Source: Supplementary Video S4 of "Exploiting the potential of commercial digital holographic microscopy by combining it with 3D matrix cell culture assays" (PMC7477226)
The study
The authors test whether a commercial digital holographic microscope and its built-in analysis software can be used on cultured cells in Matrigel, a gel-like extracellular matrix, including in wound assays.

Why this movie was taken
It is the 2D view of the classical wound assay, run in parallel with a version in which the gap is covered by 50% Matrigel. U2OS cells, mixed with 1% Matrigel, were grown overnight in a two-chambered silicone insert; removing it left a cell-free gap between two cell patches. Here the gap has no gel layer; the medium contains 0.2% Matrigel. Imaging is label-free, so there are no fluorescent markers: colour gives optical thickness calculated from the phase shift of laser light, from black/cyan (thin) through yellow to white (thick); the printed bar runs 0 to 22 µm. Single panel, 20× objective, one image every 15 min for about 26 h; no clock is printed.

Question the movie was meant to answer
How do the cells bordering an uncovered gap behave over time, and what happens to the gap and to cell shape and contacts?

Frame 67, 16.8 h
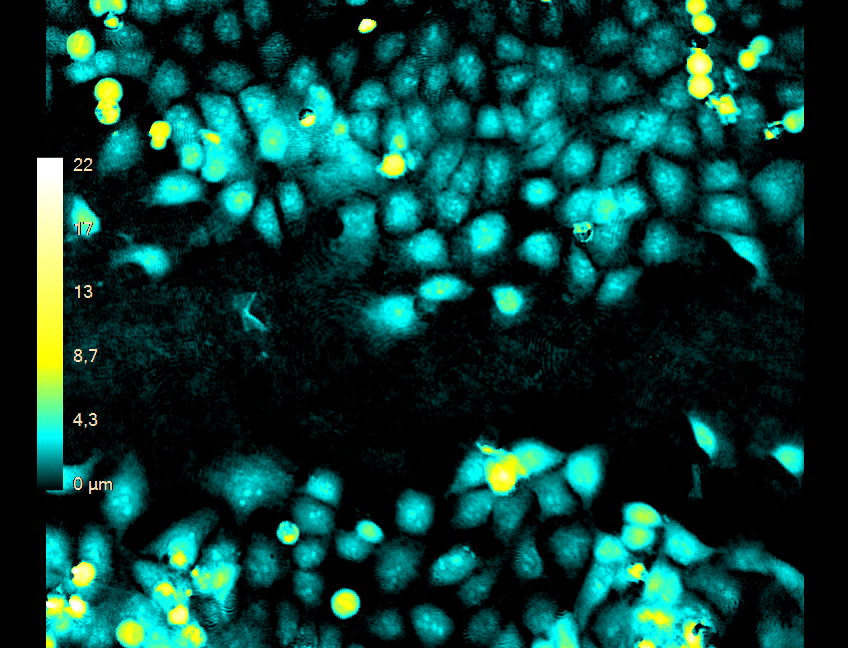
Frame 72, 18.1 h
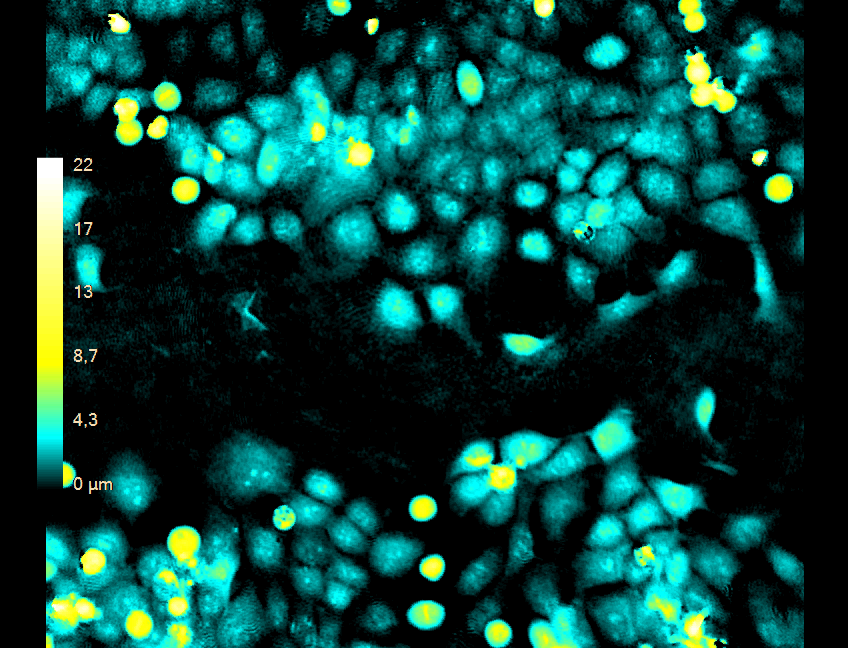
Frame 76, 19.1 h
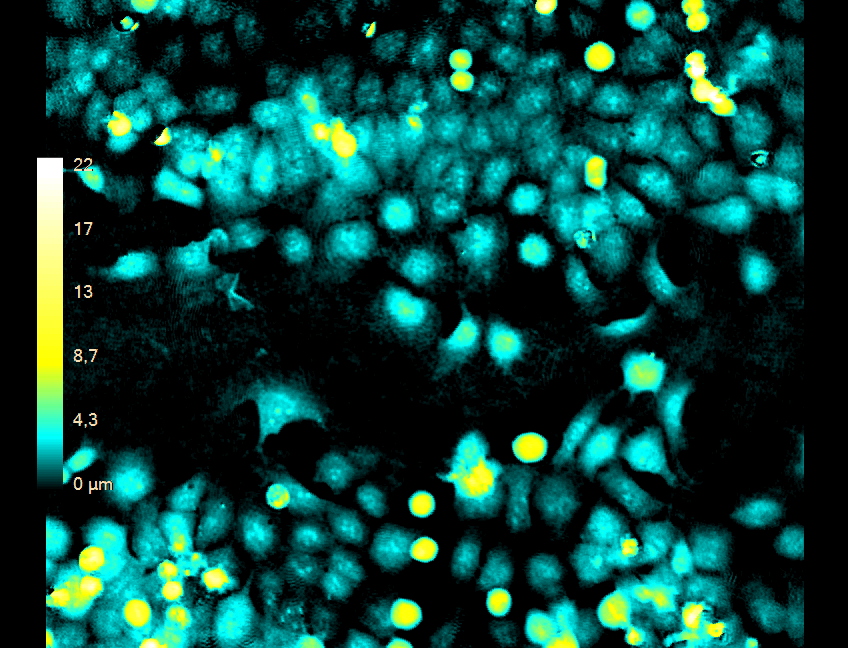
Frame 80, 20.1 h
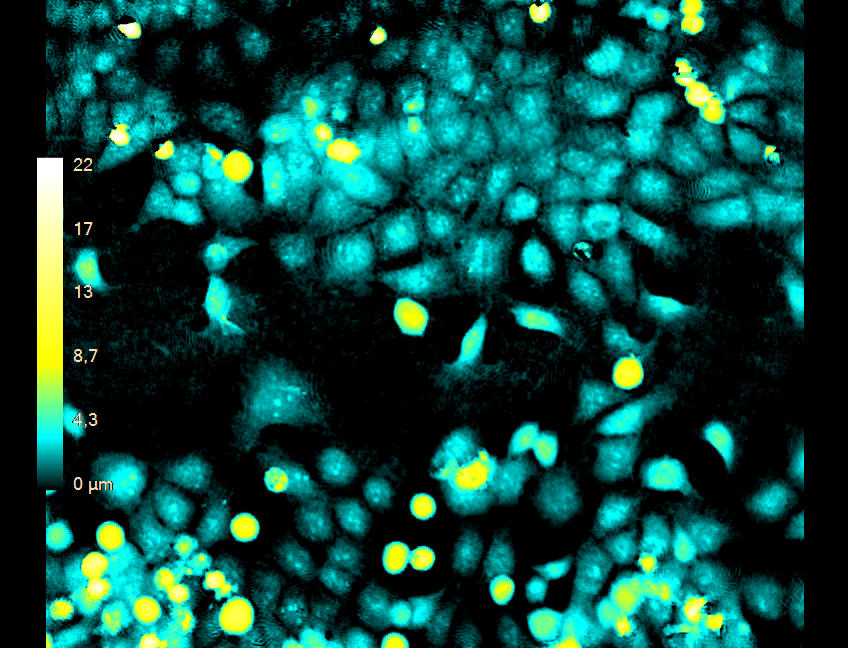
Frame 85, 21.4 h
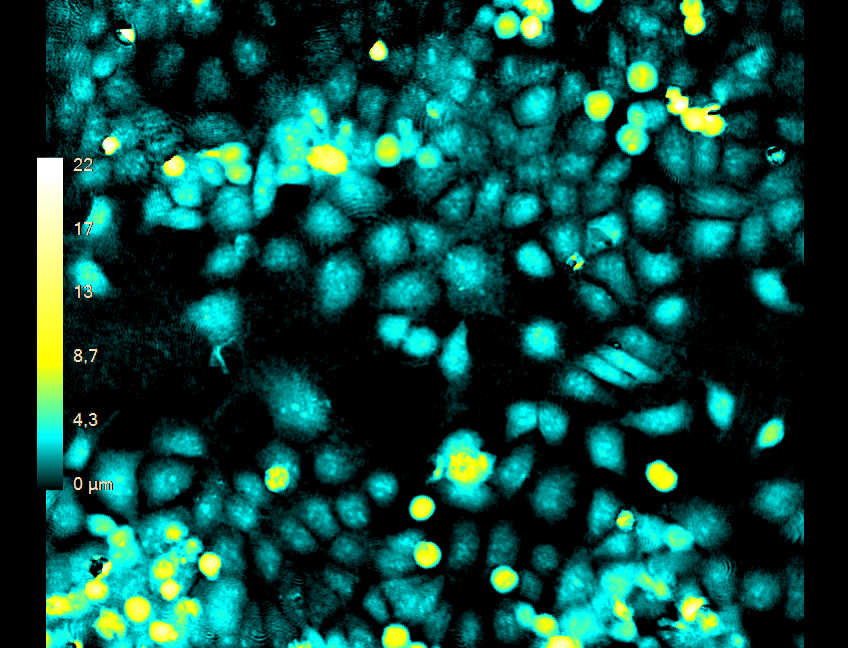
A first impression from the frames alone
The fibre moves toward an approaching scout before the visible cell body reaches it. Seen: the branched fibre rests in one place from 16.3 to 18.4 h. By 19.1 h it has shifted toward the approaching scout although bare substrate still separates them, and by 19.9 h the scout's visible edge is on it. A nearby fixed speck keeps its position, so stage drift does not explain the shift. Inference: the scout probably reaches the fibre with filopodia or a lamella too thin to register and reels it in. That would be indirect evidence for the hidden protrusions the notes can only assume, and for a reach of up to about a cell width. Alternative: cell traction transmitted through an invisible matrix film on the substrate.

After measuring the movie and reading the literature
A faintly visible cell edge drags a fibre
In one event, a crawling cancer cell apparently dragged a loose fibre toward itself, and the thin cell edge that probably did the pulling is faintly visible in the movie frame before the fibre moves, so little of the reach is hidden.

First, what is not shown: contact before the first movement is not proven, and nothing here measures adhesion or force. This is one fibre in one event, with one rod as a partial second case.

The first reader saw a branched fibre shift toward a cell across bare-looking substrate and inferred protrusions too thin to see. The movement is real; the bare substrate mostly is not.

From frames 65 to 73 the fibre stays within 0.6 px of its place relative to a fixed speck. It then moves about 4 px at frame 74, 18 px at 75 and 22 px at 76, in net up and left toward the cell, though the small first step is sideways. Speck and fibre share the stage jitter until then, so drift is not the cause.

The stills given to the first reader skipped the decisive frames. In frame 73, before the fibre moves, the cell extends a faint fan about 1 µm thick in display units. Signal between cell and fibre jumps from 18 to 99 while two neighbouring zones stay at background. At three thresholds the gap falls from 32-49 px to 10-18 px in that interval. By frame 76, cited as separated, they are joined at the lowest of these and 3-7 px apart at the others. The fan narrows as the fibre comes in; cell and fibre then travel together. The rod on the right shows the same order: still, a faint lamella nearby, then moved and touched.

The likely explanation, at about 80%, is a lamella gripping and dragging loose debris. Hidden reach is needed at most for the last 6-13 µm or so, where signal was not above background at frame 73 and only weakly so at 74. Against the pull: this fibre jumped about 90 px when an earlier cell released it, and the rod moved between frames 1 and 2 with no cell near, so passive movement keeps about 10%. A matrix film is unlikely, because the speck does not follow, but a purely local film is not excluded.

The source paper does not mention the fibre. It describes broad lamellipodia here, shows one with spikes in Fig. 4f, and warns that fine protrusions are poorly resolved. Pulling of fibres through lamellipodia is established for fibroblasts, as summarised in PMC5668372. Other movies give no independent test: S5 is the same field, sampled frames of S1, S2 and S6 show no such fibre, and S3 was not examined.

Verdict: a real, ordinary event whose likely pulling edge was mostly visible.

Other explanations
1. Hidden filopodia or lamella reaching up to about a cell width with no visible contact (the reader's version): about 5% as stated. Against: most of that width is filled by a visible lamella from frame 73. A shorter unseen rim or filopodia of roughly 6-13 µm is not excluded and is compatible with the best explanation. 
2. Traction through an invisible matrix film: about 5%. For: the fibre has a faint hazy sheet on the side facing the cell. Against: the speck about 40 px below does not follow (within about 2 px while the fibre moves 18-22 px), nor does the short faint rod to the left in frames 75-76, though its matches are weak (scores about 0.5). Neither marker lies between cell and fibre, so a local film is not excluded. 
3. Passive movement by convection or a knock: about 10%. For: 2 relocations without visible cell contact - this fibre jumped about 90 px between frames 64 and 65 after a cell let go (position at 64 read by eye), and the right-hand rod moved between frames 1 and 2 with no cell near (first-stage sheet). Against: the fibre was fixed for 2 h and the timing and net direction match the lamella. 
4. Stage drift or autofocus shift: excluded as the cause, because speck and fibre drift together until frame 73 and then separate.

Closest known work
Nearest opened: PMC5668372 (passages read). Platelet filopodia extend, bind fibrin fibres and pull them hand over hand. It states, citing Meshel et al. 2005 (Nat Cell Biol; not opened), that fibroblasts also pull hand over hand on collagen, binding through larger protrusions or lamellipodia, and release the displaced fibres. Same: protrusion, attachment, inward pull, later release. Different: cell type, an unidentified fibre, 15 min sampling, no labels. Left as new: only that one U2OS cell is seen doing this to loose debris in a holographic movie. 
PMC3791455 (passages read): macrophage filopodia hold surface-bound bacteria and a lamellipodium pushed underneath lifts them. Same: a thin cell edge dislodges an adherent object. Different: phagocyte and target. 
PMC7374753 (abstract opening only, not opened): fibroblast lateral protrusions engage neighbouring fibres. 
PMC7477226 (source, opened): lamellipodia in this assay, no fibre transport.

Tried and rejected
Stage drift: rejected by tracking speck and fibre separately. Threshold 40 for contact: not relied on although it reads 'joined' from frame 73, because it also merges background noise (in frame 65 it gave a 5 px 'gap' at a noise patch). Test for signal in the residual gap: negative at frame 73, weakly positive at 74. Tracking beyond frame 76: rejected because template scores fall and cells cover the speck. An earlier thin extension near frame 69 (gap 25 px at threshold 60, signal in the box not measured separately in the gap) did not move the fibre. Automatic centroid of the fibre failed in frames 62-64 and worked at 65-66. First attempts to read the colour bar used the wrong columns; read in a check. Not run: a threshold-by-threshold gap series for the rod, and a search of S3.

